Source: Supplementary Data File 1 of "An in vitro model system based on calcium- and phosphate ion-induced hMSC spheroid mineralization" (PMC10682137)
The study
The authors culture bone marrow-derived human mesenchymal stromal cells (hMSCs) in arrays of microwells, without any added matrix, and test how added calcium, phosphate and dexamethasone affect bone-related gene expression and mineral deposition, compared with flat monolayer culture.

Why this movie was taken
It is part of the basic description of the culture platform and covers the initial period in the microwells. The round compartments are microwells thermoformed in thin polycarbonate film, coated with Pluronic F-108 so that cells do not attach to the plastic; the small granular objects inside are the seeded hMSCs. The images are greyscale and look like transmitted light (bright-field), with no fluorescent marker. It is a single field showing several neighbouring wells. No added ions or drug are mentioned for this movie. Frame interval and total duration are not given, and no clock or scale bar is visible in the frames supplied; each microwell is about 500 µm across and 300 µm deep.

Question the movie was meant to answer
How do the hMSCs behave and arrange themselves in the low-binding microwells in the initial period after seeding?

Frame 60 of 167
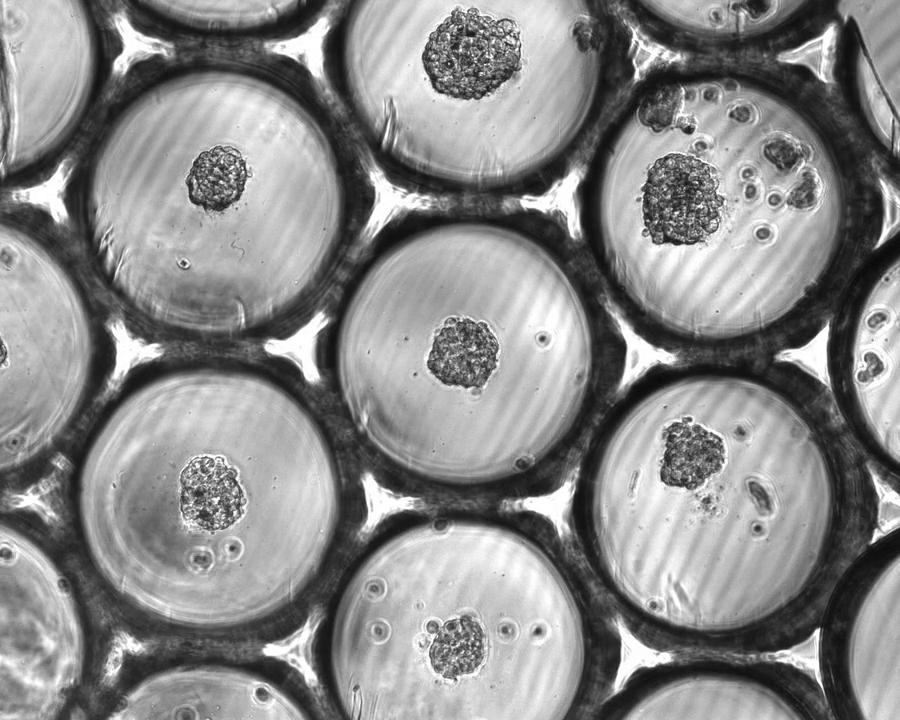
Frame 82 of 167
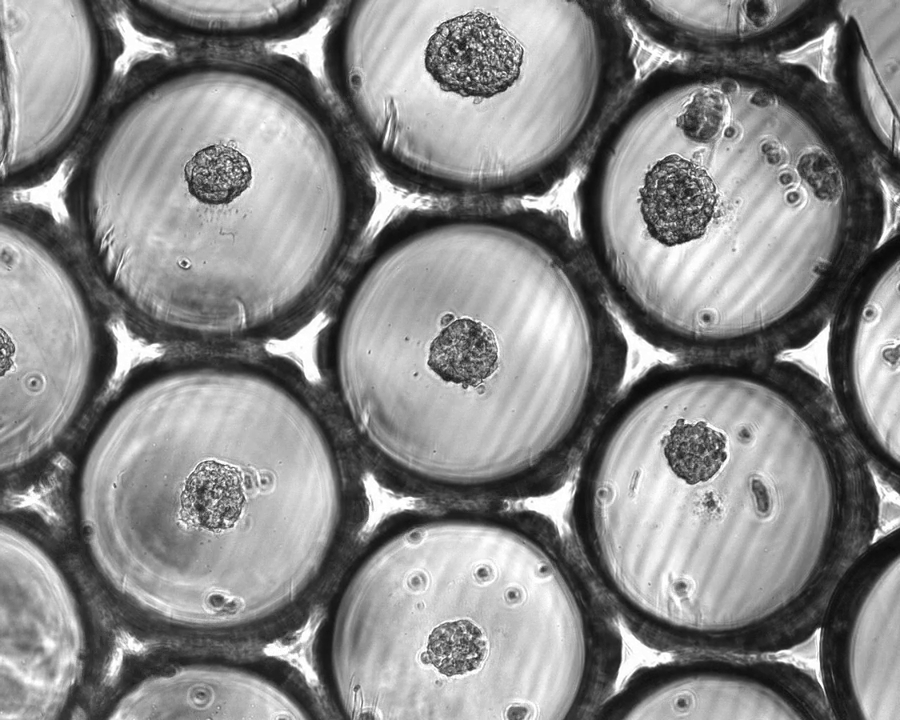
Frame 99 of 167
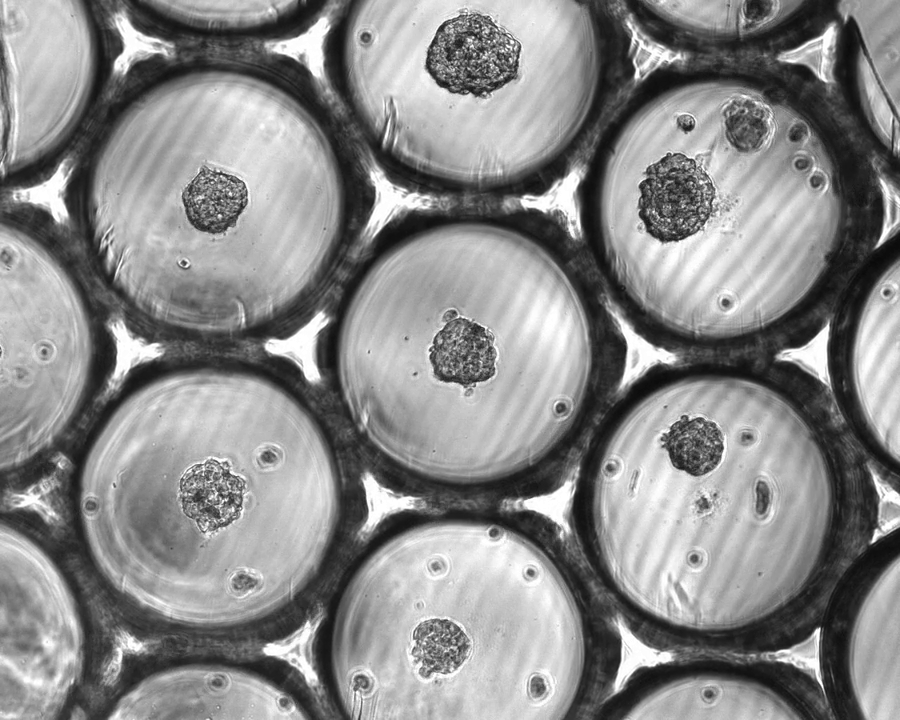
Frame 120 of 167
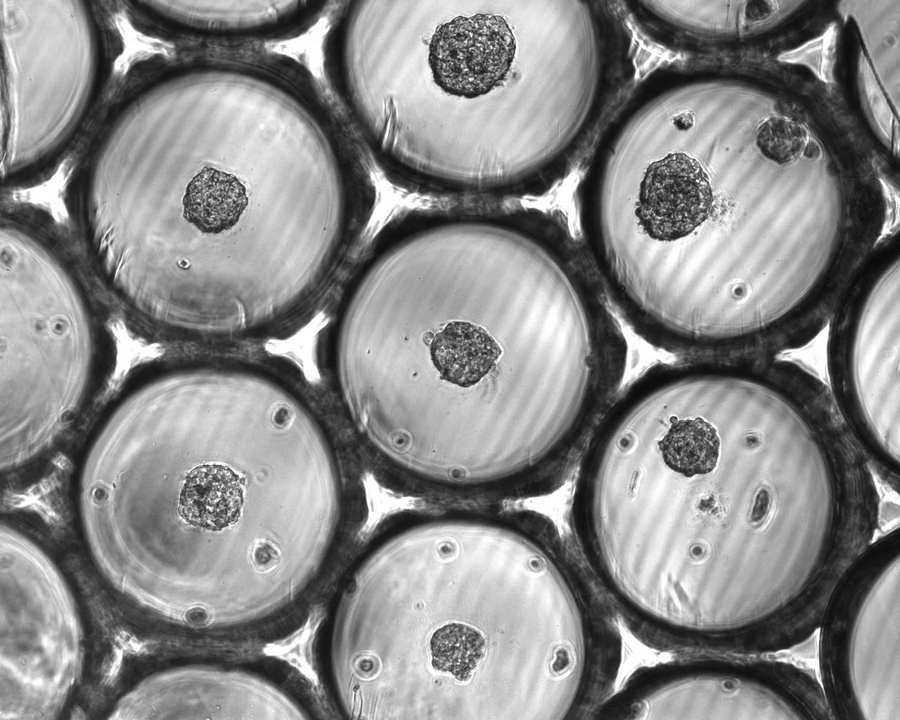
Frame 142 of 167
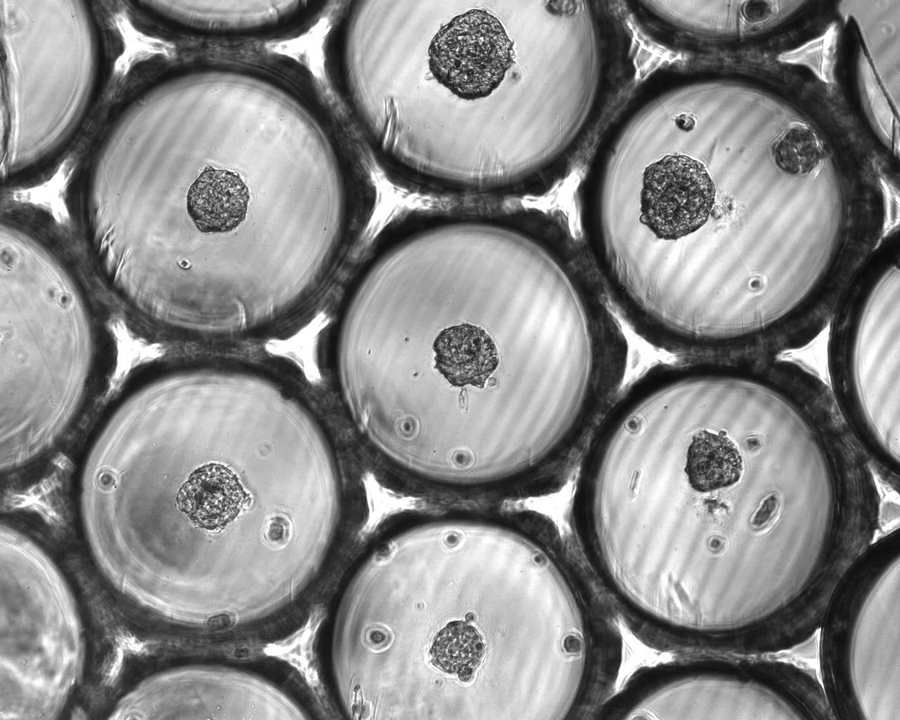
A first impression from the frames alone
Fine granular material collects at one flank of a spheroid and stays there. Seen: from about frames 60-76 small specks appear beside one flank of the main mass. They persist and look denser by about frame 129, and remain on the same side at frame 167, with no equal halo elsewhere on the rim. The notes do not describe this. Established: cells in aggregates can shed apoptotic bodies, vesicles and matrix. Inference: the flank may be a local site of cell death, bleb shedding or matrix release, or a place where drifting debris is caught. A fixed side would also argue that this large body turns little, unlike the central spheroid.

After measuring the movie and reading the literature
Specks lie near the microwell's centre
The specks beside one spheroid are real, but in the three wells where it could be checked specks are densest near the well's centre, so the one-sided look probably comes from an off-centre spheroid and not a special flank.

Human stromal cells seeded into round, non-stick microwells draw together into one body. The first reader saw fine granular material on one flank of the largest body and suggested local death, shedding or matrix release.

What failed comes first. The material does not become denser: the fixed-window count is flat from about frame 69 to 167. My own first idea, that debris keeps drifting to the centre, also failed as a rule: in this well 81 linked movements went inward and 84 outward; over seven wells 405 and 350. And nothing here can show depth, death or composition.

The specks themselves are real, present from about frame 56-60, with texture about twice that of empty plastic and five times as many on one flank as on the opposite one. The file has only 40 distinct images.

Their position is better explained by the well than by the flank. This spheroid sits about 80 µm off-centre, its rim ends almost at the well centre, and the specks lie just beyond. In this well alone, rim and centre cannot be separated. The lower-right well separates them: its pile is close to the well centre, clear of the spheroid. In 3 of 3 wells whose spheroid left the centre, specks are several times denser within 30 px of the centre than at 60-90 px. In the other four the spheroid covers the centre and the test is impossible. Both main sites lay under cells before the specks appeared. I therefore favour debris resting at the bottom of a concave well and being uncovered, at about 72%; settling and origin are inferred. Local release remains possible, because the specks first appear beside small rim cells.

The reader's side inference, that this body turns little, fits 0-8 degrees per distinct image, but the specks do not prove it.

The source paper already has the phenomenon: particles in Fig. 9B-C, a film of their accumulation, and in Fig. 2A an unremarked one-sided scatter beside a spheroid in basic medium. Fig. S3 shows curved wells, and Fig. S2A a central deposit in a cell-free well, under high phosphate. The film's rising contrast counts somewhat against purely early debris.

One event stays open: the lower-right pile's dark core vanishes when the spheroid touches it; uptake, sweeping and covering all fit. Overall this is ordinary, useful mainly as a caution about reading one-sided particle clouds.

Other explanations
A. Local shedding, death or matrix release from that flank: about 17% as the reason for the position. For: specks first appear where small cells cluster on that rim at t10-t15; no net inward drift; the upper-right pile is about 25 µm from the fitted centre. Against: amount in the fixed window does not grow; the lower-right pile is detached and central. Release by cells as the ORIGIN is untested.
B. Debris caught on or dragged off a sticky rim: about 9%. For: in the lower-right well the dark core of the pile disappears at t33-t34 when the spheroid touches and deforms towards it (1 event). Against: 1 marked speck stays put while the rim retreats, up to t26.
C. Focus, compression or illumination artefact: about 2%; empty windows read about 5 against 9-13. Circle fits for wells 2 and 5 have only 65-72% inliers.
D. Non-cellular precipitate: cannot be told apart; compatible with the best explanation.

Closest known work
PMC10682137 (source; opened): nearest. Same cells and wells; particles beside spheroids shown, one-sided in Fig. 2A and Data File 5, and called biological. Left over: presence in the first hours in this movie, and the relation to the well centre (3 of 3 assessable wells). 
PMC10419262 (opened): spheroids centre in concave and V wells, not in flat ones; same geometry, spheroids not debris. 
PMC12056507 (opened): dead-cell debris around irradiated tumour spheroids, can cover more than the spheroid; no well-centre analysis. 
PMC12522083 (opened): hMSCs in thermoformed microwells condense at the bottom within 2 h; key words returned nothing on debris. 
PMC11327450, PMC11688379, PMC10588472, PMC13396704, PMC12844868: opened for key words only, nothing on debris position. Other hits not opened.

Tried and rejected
Directed drift to the centre: rejected as a general claim after linking specks in 7 wells. 'Wells with central spheroids show no pile' withdrawn as evidence: the centre is covered there; some specks lie near the rims of centred wells too (toward/away 0.6-3.2, direction meaningless at small offset). The drop in well 1 after t23 withdrawn as evidence of position: the window is then under the spheroid. First masks included halo; well 4 mask in a check and well 5 mask in a check faulty, not used. In a check the well 5 mask hides part of the pile, and its 54 px offset is too large (38 px). Pile centroid at t16 contaminated by cells. A check returned nothing. Rotation tested in wells 2 and 3 only; well 3 correlations fell to 0.23, so no turning claimed.

